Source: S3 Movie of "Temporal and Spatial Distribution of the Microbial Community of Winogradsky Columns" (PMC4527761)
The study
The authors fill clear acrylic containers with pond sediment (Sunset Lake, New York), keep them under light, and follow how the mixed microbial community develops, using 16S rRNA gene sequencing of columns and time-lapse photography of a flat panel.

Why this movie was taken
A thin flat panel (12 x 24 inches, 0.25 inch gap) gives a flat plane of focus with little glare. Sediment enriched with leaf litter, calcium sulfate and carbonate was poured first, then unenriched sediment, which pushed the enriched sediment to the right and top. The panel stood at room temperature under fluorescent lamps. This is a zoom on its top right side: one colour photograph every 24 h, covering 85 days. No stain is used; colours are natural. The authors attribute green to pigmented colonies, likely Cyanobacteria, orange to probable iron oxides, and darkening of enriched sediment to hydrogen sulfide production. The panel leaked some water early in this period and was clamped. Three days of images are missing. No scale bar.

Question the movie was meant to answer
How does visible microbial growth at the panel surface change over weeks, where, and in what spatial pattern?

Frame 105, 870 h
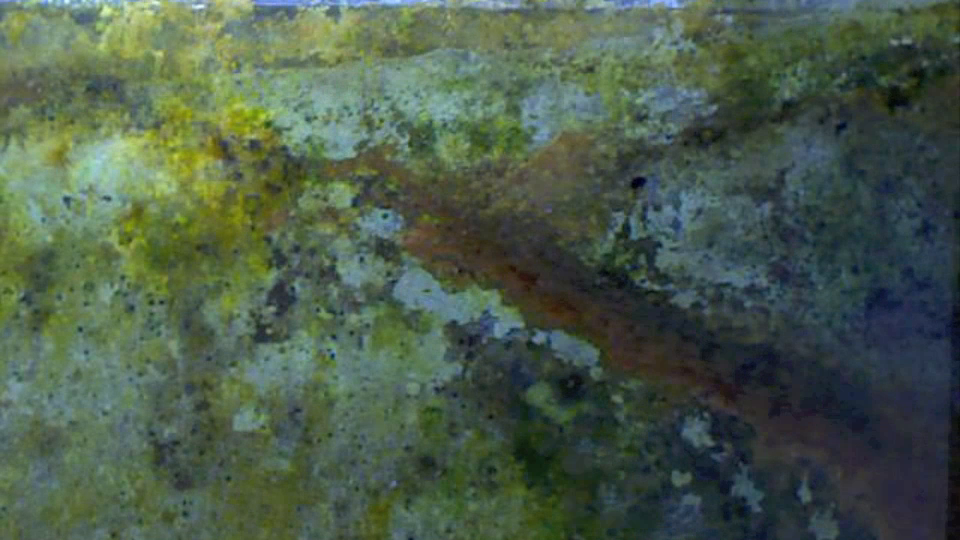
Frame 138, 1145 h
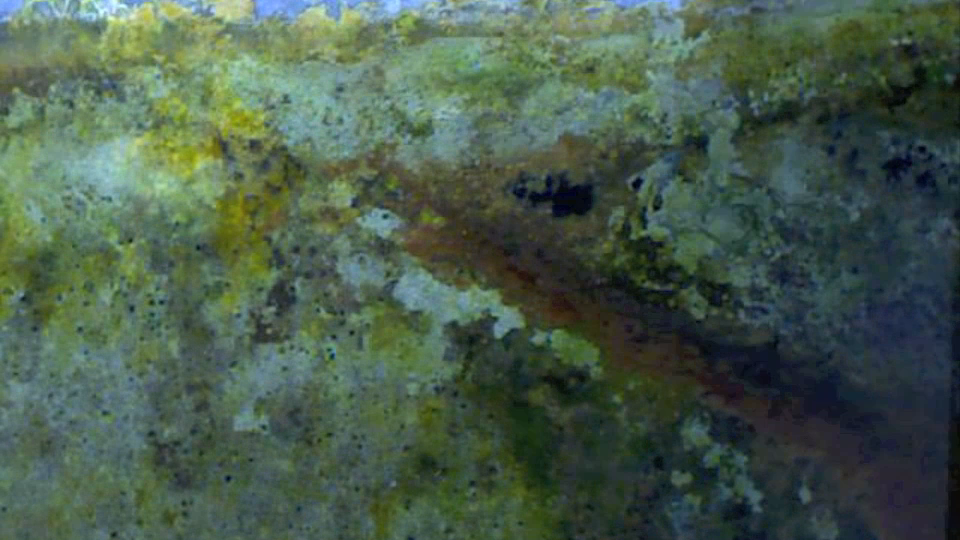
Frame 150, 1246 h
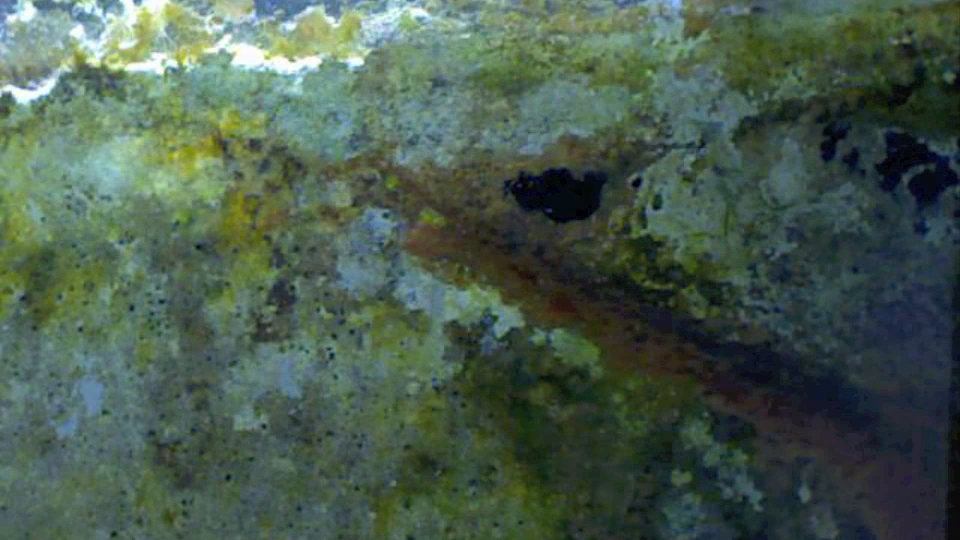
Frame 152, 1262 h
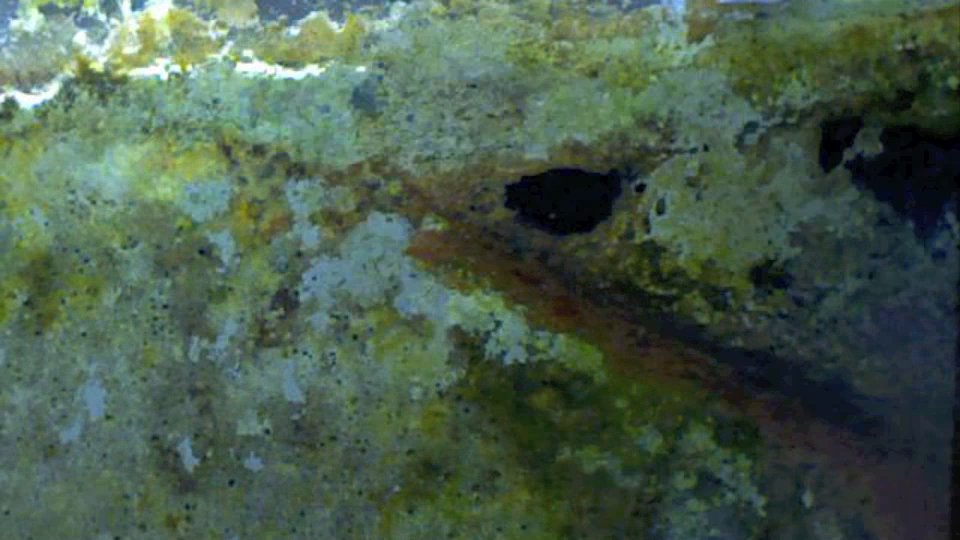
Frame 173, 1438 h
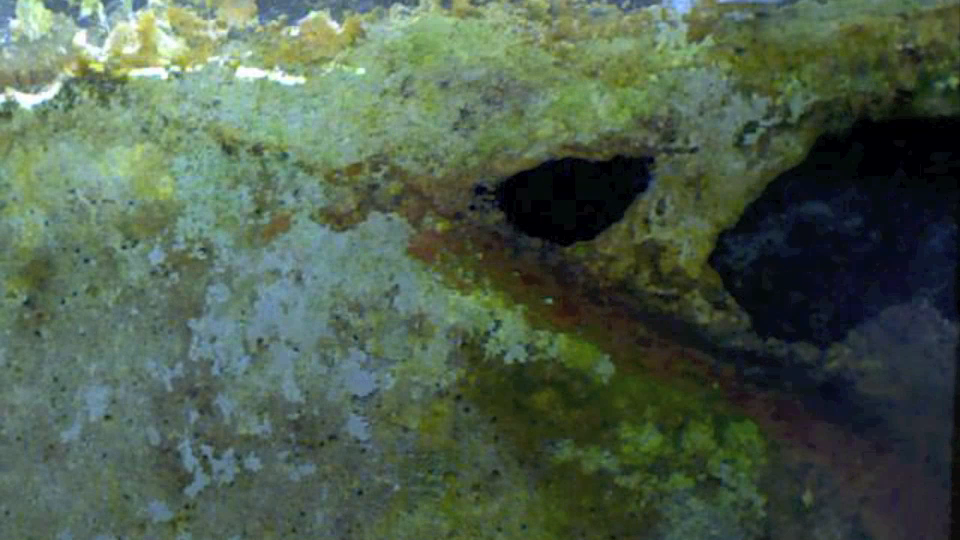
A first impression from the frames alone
The mat wrinkles and changes its folds before the hollows open around it. Frames: the pale patch greens and shows arc-like creases by about 1045 h. By 1145-1221 h the creases run steeply and converge on the wedge's upper margin, like a hanging curtain. The dark openings expand on both sides afterwards, and much of the creased film is lost by 1438 h. Knowledge: an attached sheet buckles when the material behind it shrinks or moves. Inference: creasing may be an early visible sign that litter-rich sediment is losing volume or holding gas behind the wall, about 200-400 h before this film fails. Buckling from mat growth alone is the main rival.

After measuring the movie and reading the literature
A small microbial patch refolded itself every day
In one mud-filled panel, one roughly 2 cm patch of greenish microbial film behind the clear wall changed its fold pattern between every pair of daily photographs for about eleven days while its surroundings stayed still, and it did so while the dark openings nearby were starting, not before them.

The first reader took a wrinkling green film in the litter-rich wedge as early warning that the sediment behind was hollowing. The folds are real. The warning is not supported, and the cause of the folding cannot be tested with these photographs.

Between 21 October and 1 November (frames 118-151) one patch about 2 cm across changed strongly in 11 of 11 consecutive daily pairs, with correlations of -0.02 to 0.46 against 0.95-0.97 earlier. In a box placed by eye, 9 of 11 pairs fell below 0.5, and none of 375 same-size boxes elsewhere came as low; contrast and simple sliding do not explain it. Some memory remains (0.20 at two days, 0.14 at five), so folds were largely, not wholly, replaced. S2 and S4, other parts of the same panel, show no such spot (0 of 2). By eye, arcs, rings and strands succeed one another, and a pale strand crosses the upper margin.

The claimed order fails. Dark pixels appear on the right by frames 109-118 and on the left by 121, as creasing starts; sustained growth follows within days, at any of three thresholds. Creases are gone at frame 153 with the film still intact; it darkens only from about 10-12 November, from outside inward. A lag of about 20 days to loss of that film is therefore real but single, and interrupted by a smooth phase. No general turn to steep creases was measured; alignment fell. The nominal 16 h step at 1246-1262 h hides about 95 h and a camera shift.

What moved the film is inference. Gas or water behind a loose film fits the strand, the place and the sudden calm, and air had entered the upper sediment, but no bubble is seen. Gliding cyanobacteria also fit, although in sister columns Phormidium had fallen to about 0.2% by 60 days and the panel was then about 65 days old. A small burrowing animal remains possible. Photographs every few minutes, a dark interval and a side view would separate these.

The paper treats the movie as clearing, possibly by phage; Fig 7, its only panel figure, and the text searched do not mention folding. The nearest work opened reports wall-grown Phormidium trapping oxygen, peeling and floating off. What is left as new is one confined, restless patch with daily turnover and an abrupt end, in one panel: a new case of a known kind.

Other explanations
1. Gliding filamentous cyanobacteria reorganising the mat, about 27%. For: strands and rings; published mats and bundles rearrange constantly. Against: other green areas stay stable; the panel was about 65 days old by S1 dates, whereas Phormidium in the sister columns peaked near 0.9% at 39 d and was about 0.2% at 60 d, when Anabaena was about 1.4% (Fig 3F). The patch was not sequenced.
2. A small burrowing animal, about 20%. For: winding dark lines about 1 mm wide, erratic change, small territory, sudden end; a 1/8 inch sieve would pass small fauna. Against: no animal is visible and a text search for worms, larvae and invertebrates found nothing.
3. Buckling from mat growth alone, about 8%. For: known mechanism; the patch greened. Against: folds are replaced; but the weak residual memory over 5 days (0.14) is not zero.
4. Sediment shrinking behind the film as an early sign of hollowing, about 4%. For: the film is eventually lost, about 20 days later, and the openings' sustained growth follows first creasing by days. Against: first openings overlap the creasing; film smooth at 153 before loss; loss sweeps in from outside.
5. Artefact, about 1%: excluded by stable neighbours, equal contrast and no rescue by shifting.

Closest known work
PMC3222309 (opened at passages), nearest: wall-grown Phormidium and Planktothrix trap oxygen bubbles, peel from vessel sides and detach after about 22-28 days. Same: phototroph film leaving a transparent wall. Differs: clean culture, no daily fold dynamics.
PMC4561352 (opened at passages): Lake Huron Oscillatoria mats, group motility; mat fingers raised by trapped H2S and CH4. Differs: lake floor and dishes, no refolding wall patch.
PMC4284469 (opened at passages): Phormidium bundles and spirals always rearranging. Differs: agar.
PMC9208754 (opened at passages): confined biofilms buckle and delaminate as they grow. Differs: Pseudomonas under flow.
PMC3321014 (abstract only): Wormcam time-lapse of sediment fauna; marine.
PMC4125166 (abstract only): Winogradsky sequencing.
Left as new: only the confined patch, its daily turnover and its abrupt stop, once.

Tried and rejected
Ridge strength in the mat rose only from about 31 to 42 and does not isolate the event. Orientation statistics contradicted the turn to steep. Optical-flow vectors were discarded: the frames are too dissimilar, and a rigid slide does not rescue the match. Water-line drop as trigger: too late. Camera shift: only at 151-153. My own 'no pattern survives two days': narrowed after the all-lag test. My 'Phormidium at comparable ages': withdrawn after Fig 3F. Imperfect controls: a striated patch (from frame 46), pale lifted sheets at lower left (from 206) and a large pale sheet in S1 near frame 491 did not become dark hollows in the later sheets viewed, but they rearranged less.

